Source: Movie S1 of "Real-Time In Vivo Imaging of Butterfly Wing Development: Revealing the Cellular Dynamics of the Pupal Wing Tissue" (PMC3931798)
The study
The authors expose the developing wings of living pupae of the blue pansy butterfly, Junonia orithya, and film them with several kinds of microscope and camera to describe normal wing development.

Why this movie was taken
It is the whole-wing record of one pupa, planned to run from the early pupal stage to eclosion. Within 1 h after pupation, the forewing on one side was lifted from tip to base with forceps, exposing the dorsal hindwing and ventral forewing; the surfaces were covered with clear plastic wrap or cover glass. The animal is wild-type, kept at about 27 °C. This is bright-field colour imaging with a digital SLR camera and macro lens, with no dye or marker, so colours are those of the animal. Single view; no labels, clock or scale bar seen in the supplied frames. Images were taken every 1 min; the paper gives 1 s of the original movie as 0.5 h, but this file has many repeated frames, so its timing is unsure.

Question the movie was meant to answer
How do the exposed wings change in appearance, extent and colour during pupal life, and when and where?

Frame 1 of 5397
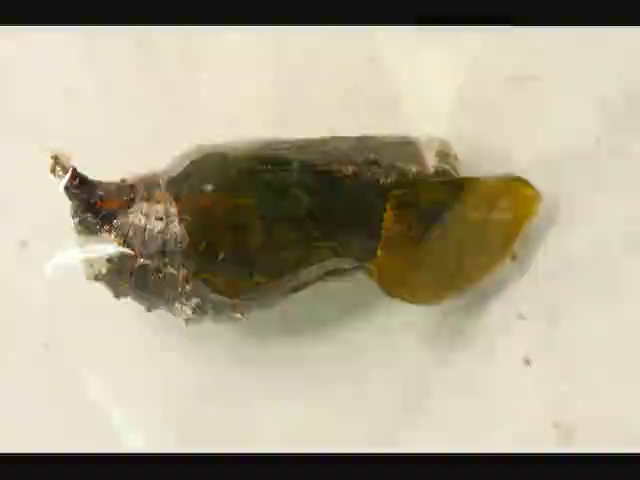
This system is a living blue pansy pupa whose wings are still thin, two-layered epithelial sacs, with dorsal and ventral cell sheets enclosing haemolymph-filled spaces, veins and tracheae. Normally the forewing covers the hindwing beneath the hardening pupal case, hiding both facing surfaces. Here the forewing has been folded back on its base, so it probably forms the amber flap extending beyond the body, ventral side up, while the exposed dorsal hindwing lies over the dark body between that flap and the tapering, spiny abdomen.

In butterflies generally, selected epidermal cells become scale precursors, each building a scale and its socket. Scales secrete cuticle and then make or take up pigment late in pupal life, in a pattern specified much earlier by signals across the epithelium. The movie asks when and where these hidden steps become visible, and whether the exposed tissue changes extent along the way.

The wings now look immature: the forewing is translucent and nearly uniform, and neither wing shows eyespots, bands or a scale covering. With no dye present, the amber probably comes from haemolymph and cuticle, and the hindwing's darkness largely from the body beneath. Absent colour does not mean absent patterning, since positional signalling may already be under way.

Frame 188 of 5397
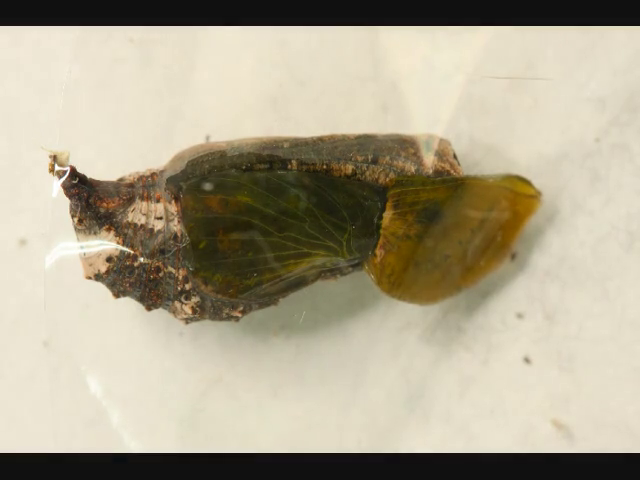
The pupal cuticle is hardening and tanning while the wings remain unpigmented. The exposed body case shifts gradually from translucent grey-green to mottled brown, and the abdominal segments gain contrast between dark spots and pale patches. This fits the quinone cross-linking and melanin deposition known in newly formed insect cuticle; it belongs to the pupal shell, not the adult wing pattern.

The hindwing epithelium shows a branching system radiating from its hinge toward the margin near the abdomen. These pale lines are probably vein spaces with the tracheae inside them, which carry haemolymph and air to the growing cell sheets. They stay in place once resolved, so their sudden appearance reflects the blurred opening image rather than vein formation, and the earlier description of featureless wings was partly due to that blur.

The forewing keeps its outline, with faint veins near its base and slight mottling that may be early clouding or a surface response to exposure. Neither wing visibly expands or shows scale colour.

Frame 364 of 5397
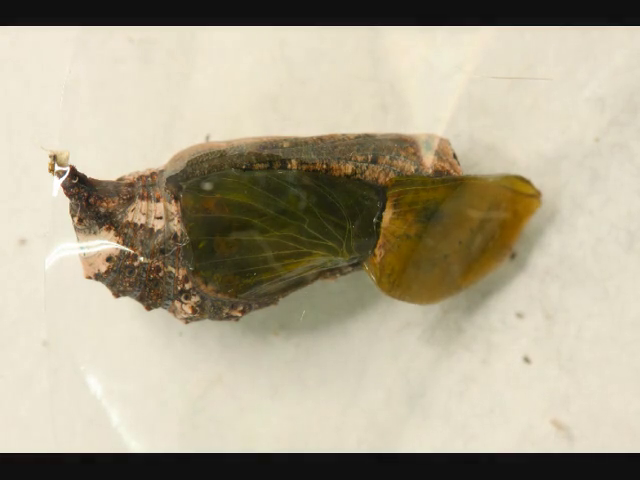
The pupal case continues to tan, at much the same pace as before. The cuticle along the body next to the hindwing shifts from greyish to warmer brown in small steps while the background keeps its tint, so sclerotization and pigmentation of the pupal shell are still under way.

Beneath the still unpigmented hindwing, the rusty patches toward the abdominal margin gradually fade into a more even green. They are unlikely to be wing pattern, because they are diffuse and ignore the veins. More probably they are fat body or other internal tissue seen through the transparent wing, now being rearranged or veiled by a slightly cloudier epithelium; the frames cannot separate these. The vein spaces keep their branching layout, so the hindwing is not visibly being stretched or remodelled at this scale.

The forewing also holds its outline, while dark flecks near its base become slightly clearer. Their irregular placement suggests local melanization after handling, or internal debris, rather than scale colour. Scale precursors may be differentiating, but this view cannot resolve them.

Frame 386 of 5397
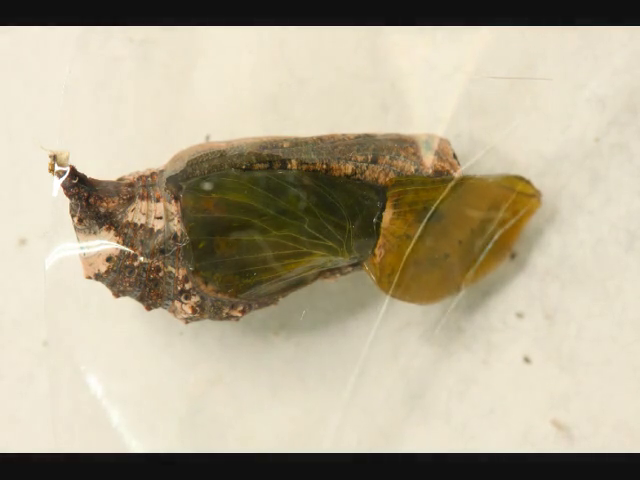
The wings stay in their unpigmented, pre-scale-colour phase, with no visible developmental step in this interval. The hindwing keeps the same branching vein spaces and margin, the forewing keeps its outline and scattered dark flecks, and the pupal case holds its brown mottling. The epithelia are therefore not visibly expanding, contracting or colouring here, although signalling and scale-precursor differentiation could continue below this resolution.

The pale lines that strengthen across the forewing are not new veins or tracheae: they cut across its surface and run on past the wing margin, so they are most likely creases in the covering film. They also border the hazy band already lying over the forewing. This weakens the earlier suggestion that its cloudiness was a tissue response, since the film probably accounts for much of it. The forewing cells beneath may be unchanged.

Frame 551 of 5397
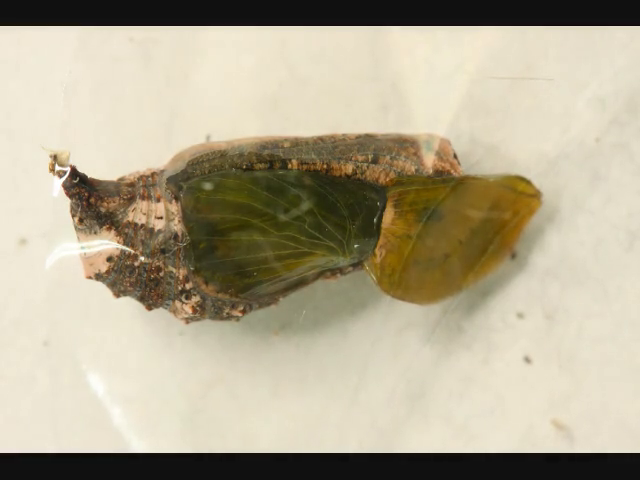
The wings remain in the long unpigmented phase: neither shows scale colour, eyespots or bands, and both keep their outlines. The hindwing vein spaces hold the same branching layout, so there is no visible expansion or contraction. Scale precursors may be differentiating, but that is known from other butterflies rather than seen here.

The one slow change is beneath the hindwing, where the remaining rusty patches toward the abdominal margin fade further into even green. This continues the earlier trend and still fits either internal tissue, perhaps fat body, shifting under the transparent wing or the epithelium becoming slightly cloudier. Sharp veins argue against strong clouding. The pale smudge that develops over the central hindwing crosses the veins, so it is probably moisture or film contact rather than early pattern.

The forewing's bright lines vanish late, on and off the tissue together, which supports their origin in the film; its scattered dark flecks stay put.

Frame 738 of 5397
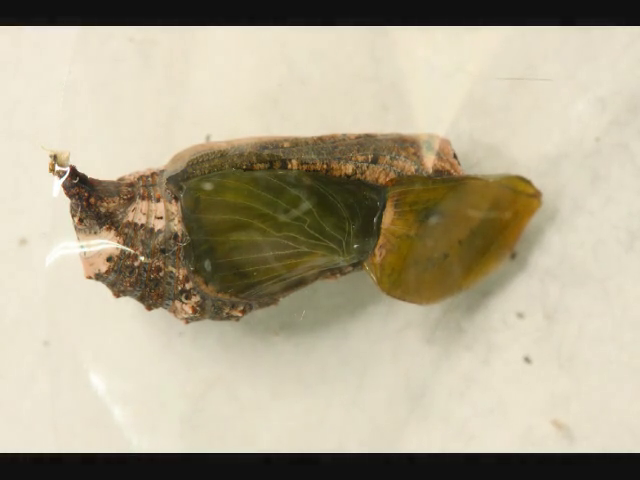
The wings are still in the unpigmented phase, and the main trend is a slow evening-out of the hindwing. Its last rusty patches near the abdominal margin are almost gone, leaving a slightly lighter, more uniform green between veins that stay crisp and in the same branching layout. Because the veins remain sharp, the change more likely lies beneath the transparent epithelium, perhaps fat body or haemolymph redistributing as larval tissues are remodelled, though slight thickening or clouding of the cell sheets could contribute. It is too diffuse to be scale colour.

Neither wing changes extent. The hindwing veins near the hinge do shift very slightly and return twice, around frames 640 and 685, while the pupal case stays still. These may be first weak twitches of the wing, but they are close to the limit of detection. The case now changes little, so its tanning has slowed.

On the forewing, a small pale grey spot appears within one sampled step near frame 694, too suddenly for tissue growth, so a droplet or film contact is likelier than an eyespot. The dark flecks do not spread, which fits fixed melanization or debris. The film creases return and fade. Scale-cell differentiation may be proceeding unseen.

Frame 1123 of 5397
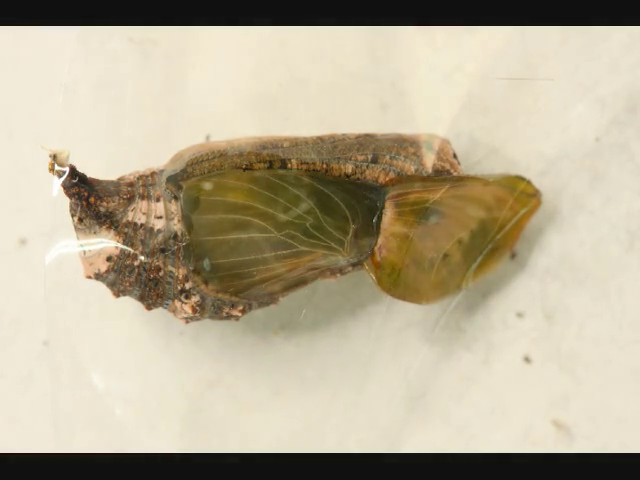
The hindwing has begun to contract in brief pulses while its tissue clouds. At least nine times between frames 748 and 1108, veins in the middle and hinge regions jump, mainly toward the outer margin, and recover by the next sample. The largest shift is about 1.5% of the wing's length. Tissue near that margin moves much less and the pupal case not at all, so the wing is deforming rather than the body drifting. Sparse sampling hides the true rhythm. Slow whole-wing contractions are known from this semi-transparent stage in other butterflies (PMC6237780); haemolymph pumping or shortening of the epithelium could drive them, and the frames cannot separate these.

The hindwing's tracheae or vein spaces become paler and broader, and the sheet between them turns from dark green to milkier olive, probably as cells thicken or scales begin to grow. A darker, clearer rim becomes visible just inside the margin beside the abdomen, as if the clouding sheet stopped short of it.

The forewing becomes uneven, pinker near its base with greenish blotches farther out. Its grey spot stays put without rings, so fluid or film contact fits better than an eyespot. Scale pigment is absent.

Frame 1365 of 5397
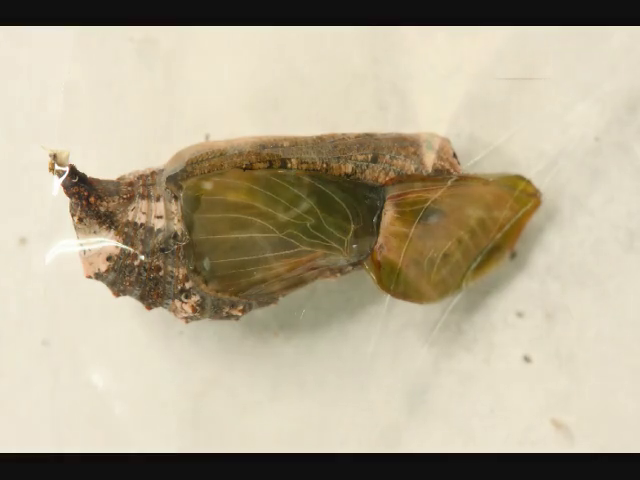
The forewing's ventral cell sheet is probably becoming distinct from the peripheral tissue around it, though it still has no scale colour. A pinkish-tan field spreads over its centre, and the greenish blotches sharpen into a row of evenly spaced bars along the field's outer border. Their regular repeat suggests one per space between veins, where the tissue is still clearer or more fluid-filled. In the related J. almana the ventral wing proper likewise looks pink, with a bordering vein space separating it from peripheral tissue that later degenerates (PMC6237780); that reading is likely here but the sheets are not resolved. The short pale lines among the bars brighten with the film crease, so they may be wrinkles in the film rather than veins or tracheae.

The hindwing still contracts: its middle and hinge regions jump toward the outer margin and recover, most clearly around frames 1198 and 1261, while the case stays nearly still. Clear pulses are fewer than before, although brief ones could fall between samples. Its olive clouding hardly advances, and the clear rim beside the abdomen persists, so its milky sheet has not yet reached that margin.

The grey forewing spot gains no rings.

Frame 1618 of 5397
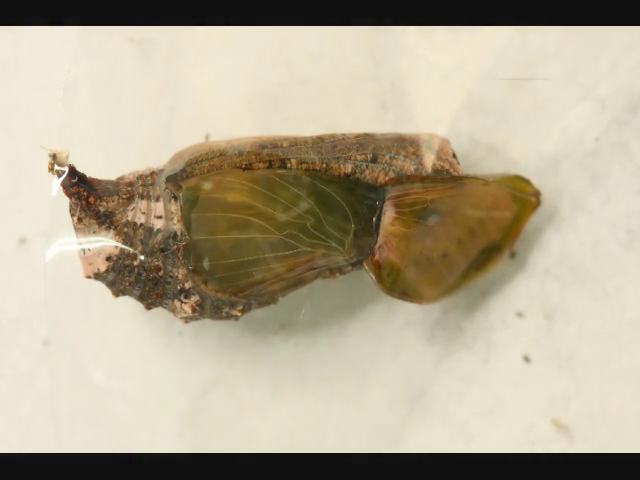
The forewing is probably resizing within its fixed pupal cuticle. The pinkish-tan field, most likely the ventral wing proper, now has a definite edge, rounded at the apex and straight toward the rear base, and a greener rim separates it from the cuticle. The greenish bars shorten and fade into the field. Part of the rim follows the former film crease, but its apical and rear parts do not and persist after the crease fades, so film contact alone is a poor explanation. Near the apex the tissue outside the field also starts to draw away from the cuticle. In J. almana the ventral sheet pulls inward while peripheral tissue, outside the future adult margin, is lost (PMC6237780); cell death is known to shape that margin in butterflies, but none is visible here.

A loose row of small dark dots remains in the field. They could be earlier flecks or cuticle marks; in Junonia, pupal cuticle spots can overlie eyespot centres, but that link is only a guess.

The hindwing's clear contractions become rare, near frame 1414 and, more strongly, 1603, when veins in its outer half jump toward the front edge. It becomes only slightly browner and keeps its clear rim beside the abdomen.

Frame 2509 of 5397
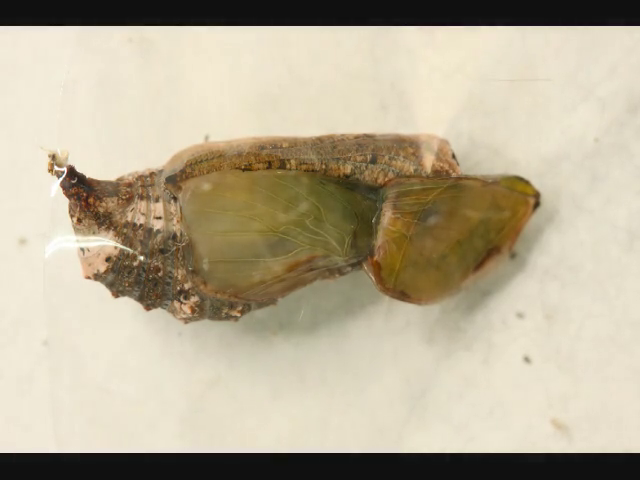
The wings complete a large readjustment of their tissue, and the hindwing then turns milky. Between about frames 1620 and 1920 the hindwing veins slide toward its front edge by unequal amounts, up to roughly 6% of the wing's width, while the case stays still; over the same period the clear rim beside the abdomen vanishes as the sheet reaches the margin. Small, frequent contraction pulses run from about 1660 to 2130, then are no longer detected. Fine lines cross the hindwing between its veins around 1800-2000, perhaps folds or aligned cell rows.

The forewing's pinkish field spreads outward and covers its green rim by about 2050. The tissue margin meanwhile draws back from the cuticle, leaving a pale empty strip and a reddish-brown edge. This resembles the loss of peripheral tissue and re-expansion of the ventral sheet described in J. almana (PMC6237780), where the end of contractions marks the end of the semi-transparent stage.

From about frame 1760 the hindwing pales steadily, most strongly toward the abdomen, and veils its veins. The background barely changes, so lighting is an unlikely cause. Growth of unpigmented scales is probable, though individual scales are unresolved and neither wing shows pigment pattern.

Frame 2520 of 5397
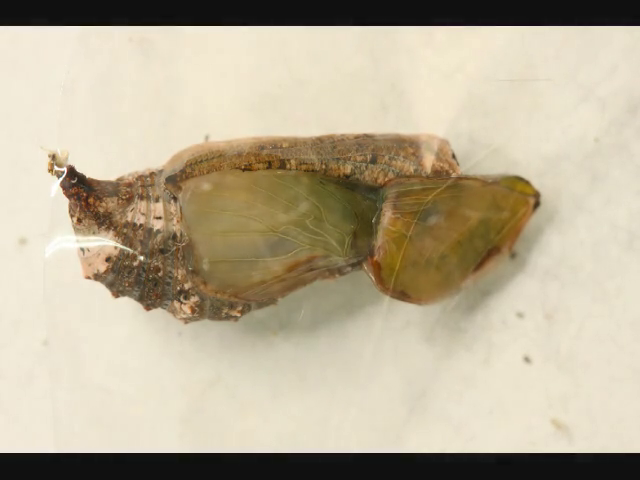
The wings show no visible developmental step over this short interval. The hindwing remains a milky, unpigmented sheet, palest toward the abdomen and darker near the hinge, with the same vein layout and margin. The clouding gained earlier neither advances nor reverses, so it behaves like a lasting tissue state rather than a passing lighting effect. That fits unpigmented scale growth, which this view cannot resolve and which would be too slow to register here.

The forewing also keeps its outline, golden translucence, grey spot and reddish-brown edge. The long line brightening across it continues past both margins onto the background, so it is the film crease and not a vein.

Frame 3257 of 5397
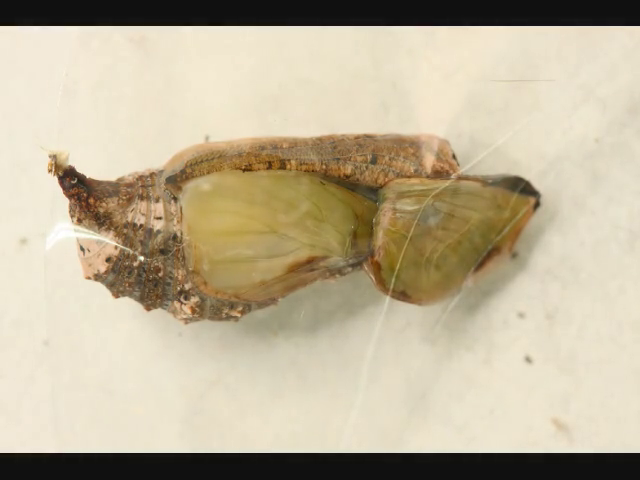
The hindwing is becoming an opaque, cream-yellow sheet as its cells and probably its growing scales scatter more light. The change is gradual and continuous: the area near the abdomen pales first, then the paling spreads toward the hinge. Many veins shift from pale lines on darker tissue to darker greenish lines on pale tissue. This reversal suggests the tissue between veins has thickened or whitened while the vein spaces stay clearer. It strengthens the scale-growth reading, though scales remain unresolved. The yellow is diffuse and probably comes partly from haemolymph or fat body beneath, so it is not yet evidence of scale pigment.

The forewing lags, turning from golden to olive and slightly paler late, with its extent little changed. Its far corner, a pocket outside the wing's own margin line, blackens between about frames 2700 and 2900 and stays dark, while a brown streak deepens along the hindwing edge. Both are confined to edges, so melanization of dying peripheral tissue, wounding or drying is likelier than adult pattern.

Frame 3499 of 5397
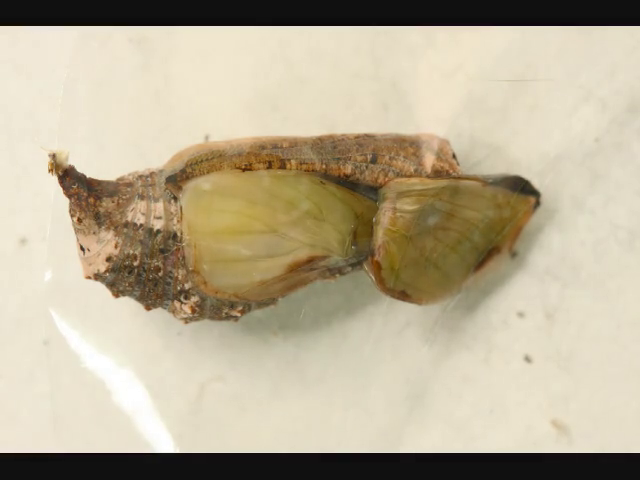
The wings pause visibly at the unpigmented, light-scattering stage. The hindwing stays opaque cream-yellow between darker greenish veins, with any further paling too slight to separate from lighting changes, and the forewing remains more translucent and olive. Both keep their extent. The whitening has therefore slowed or levelled off, as might happen if scales are maturing before taking on pigment; in other butterflies scale colour comes late in pupal life, but no scales or pattern can be resolved here.

The forewing's blackened corner, brown edges and grey spot neither spread nor gain rings, which fits stable local damage or melanization better than an advancing colour pattern.

Some pale wavy lines inside the forewing brighten and vanish together with the film crease, so they are probably wrinkles rather than veins or tracheae; the darker lines that persist when the crease fades are better candidates.

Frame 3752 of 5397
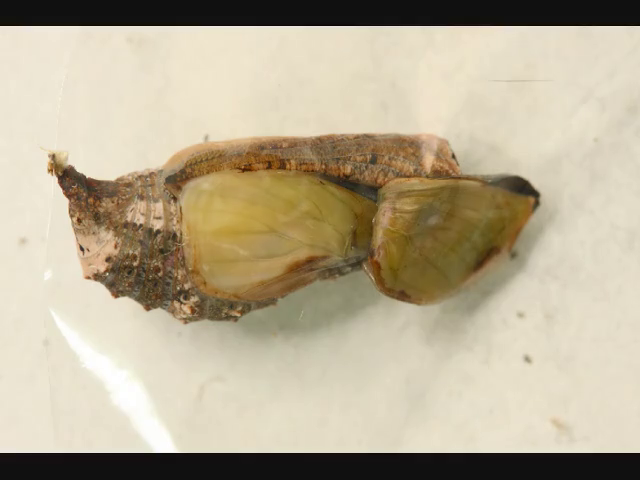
The wings stay in the visible lull before scale colour, with the hindwing drifting only slightly from greenish cream toward a warmer yellow. The drift is gradual and a little clearer late. It is diffuse across the wing, with no bands, spots or eyespot rings, so it does not look like the start of adult patterning. The hindwing cell sheets and their probable scales may be hiding more of the green tissue beneath, or the haemolymph or fat body behind them may be yellowing. The pupal case and forewing also look slightly warmer, so a lighting shift may account for much of it.

The darker hindwing veins keep their layout, and both wings hold their extent, so the tissue is not visibly expanding or shrinking. The forewing remains olive-gold and more translucent than the hindwing. Its blackened corner, brown edges and grey spot do not advance, which continues to favour stable local damage over developing pattern. Scale maturation may be continuing, but this view cannot show it.

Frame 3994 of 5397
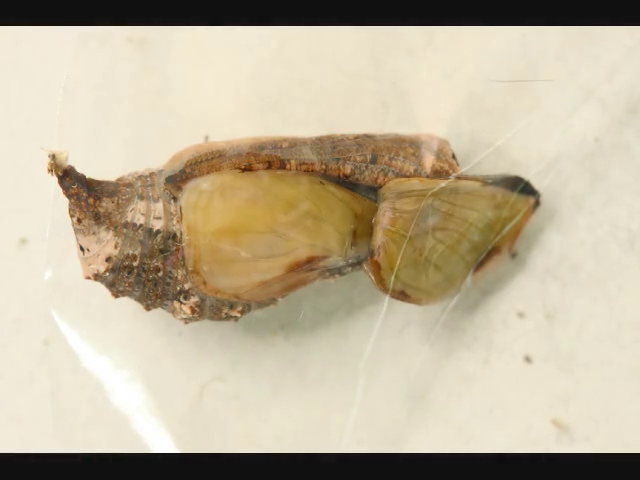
The hindwing is losing its green and turning warm amber-cream, a gradual drift that carries on from the last interval and is clearest by its end. The background changes much less, which makes the lighting shift I suggested earlier a less likely full explanation. The greenish veins also fade into the tissue between them, so the cell sheets and their probable scales may be hiding more of the body beneath, or the haemolymph and fat body behind them may be yellowing. Early yellowish scale pigment is possible, but the colour is diffuse, with no bands or eyespots to support it.

The forewing holds its extent and remains olive-gold. Its repeated curved lines and a pale branching set sharpen late as the film crease returns. Clearing haze or changed film contact could reveal real veins or tracheae at the same moment, so I was too quick to discount such lines because they appear with the crease. The dark corner and brown edges remain stable.

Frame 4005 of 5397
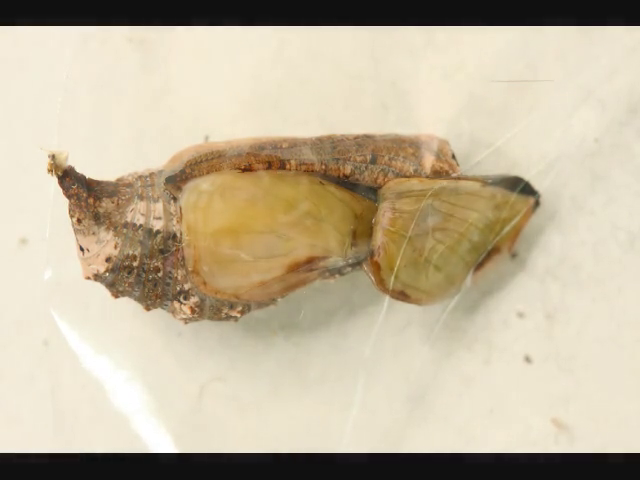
The wings show no visible developmental step over this short interval. The hindwing remains an opaque, amber-cream sheet with faint veins, and the forewing keeps its olive-gold translucence, outline, dark corner and brown edges. The slight tint differences are no larger than ordinary lighting flicker, so the hindwing's recent warming neither clearly advances nor reverses. That fits a slow change in the cell sheets, their probable scales or the fluid behind them; scale pigment could be starting too faintly to detect, but no band or eyespot supports it.

In the forewing, the repeated curved dark lines and the pale branching set near its base hold their places while the film crease dims where it crosses the wing's upper part. This modestly supports reading them as veins or tracheae in the tissue, although the crease has not disappeared and film wrinkles cannot be fully excluded.

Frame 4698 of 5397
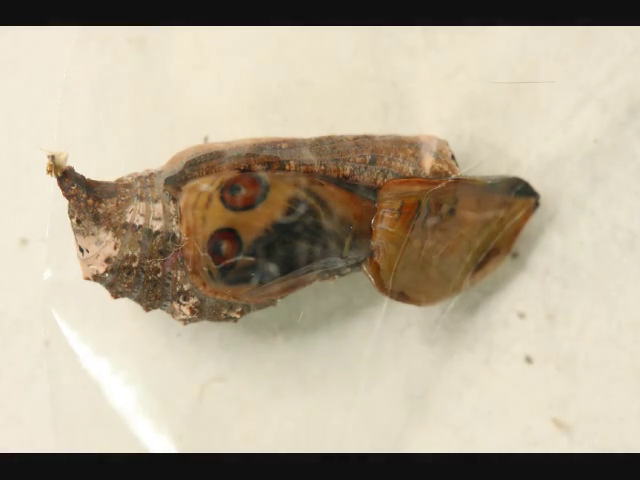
The hindwing scales are now making pigment, so a pattern specified earlier becomes visible in sequence. Two eyespots emerge first as faint orange blushes, the rear slightly ahead, then become red rings around pale centres. Next, a grey spot appears between the rear eyespot and the hinge, blackens, joins a smaller neighbour and expands rapidly across the central and rear wing. Black then starts in patches around the rear eyespot, closes into outer rings around both and darkens their centres. As it does, the red area of the rear eyespot shrinks by more than half. Faint dark lines appear near the outer margin.

Red before black is the usual order in several nymphalids, and in J. orithya black areas are known to expand over the red ring (PMC6237780). The dark front most likely marks staggered melanin synthesis, not travelling pigment; red scales overtaken by it are probably masked rather than emptied. In J. orithya such melanin can underlie structural blue.

The forewing lags, browning mainly late, with orange, dark-edged bars near its base. Both wings keep their extent. The earlier amber drift may therefore have included the first scale pigment.

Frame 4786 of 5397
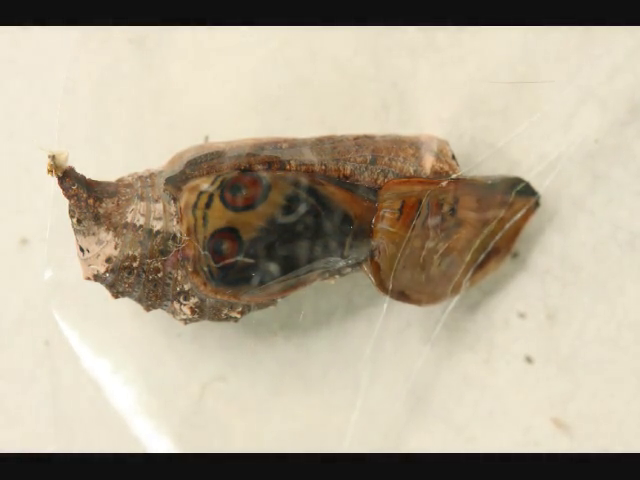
Melanin synthesis is now spreading to the hindwing's remaining black elements while its main dark field fills in. The submarginal lines behind the eyespots change most: faint brown traces darken steadily into paired, broken black lines, clearest near the front eyespot. They sharpen where they first appeared, which fits scale cells fixed earlier as "black" switching on melanin late, rather than pigment travelling from the dark field.

That field grows denser and fills some gaps toward the front margin and hinge, but its diagonal edge moves only a little toward the eyespots, leaving the tan band between them. The advance may be slowing as it nears a prepatterned boundary. The eyespots' black outer rings thicken and darken around the red without the eyespots clearly enlarging. No structural blue is evident.

The forewing still lags: its base turns a deeper orange-brown and the dark-edged bars there strengthen gradually, so its scales are probably starting a similar programme later. Both wings keep their extent.

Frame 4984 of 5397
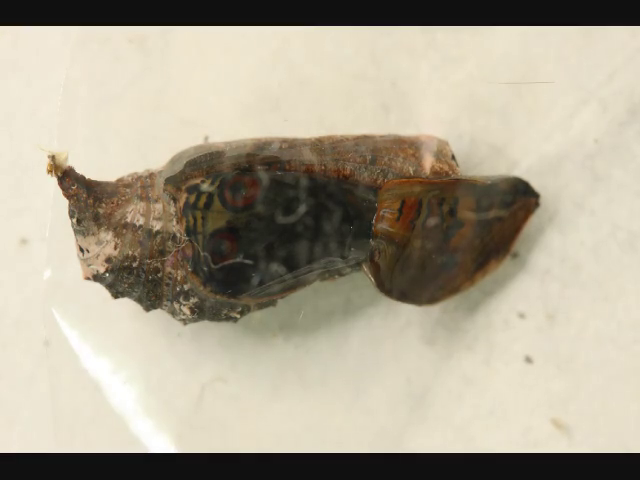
The hindwing's black areas are filling in while the whole insect dims, and the forewing scales move into their own colour programme. The hindwing's dark field fills the last brown wedge near the hinge and front margin, and the submarginal black lines thicken. The tan band and red eyespot rings also sink toward olive and dull brown, but without a crisp new front crossing the band. Pale abdominal patches, the case and the forewing dim over the same frames while the background stays steady. Much of this loss is therefore probably optical: fluid around the scales, or darker tissue beneath the thin wing, would hide pale and red scales. Some of the red may also be overpainted, since black expands over the eyespot ring in J. orithya (PMC6237780). No structural blue is evident.

The forewing changes gradually from translucent brown to darker olive-brown. Its basal orange bars redden between strengthening black edges, and orange-brown patches emerge farther out. A blue-grey spot also appears early in its rear half and persists, possibly an eyespot centre, though no rings are resolved. Both wings keep their extent.

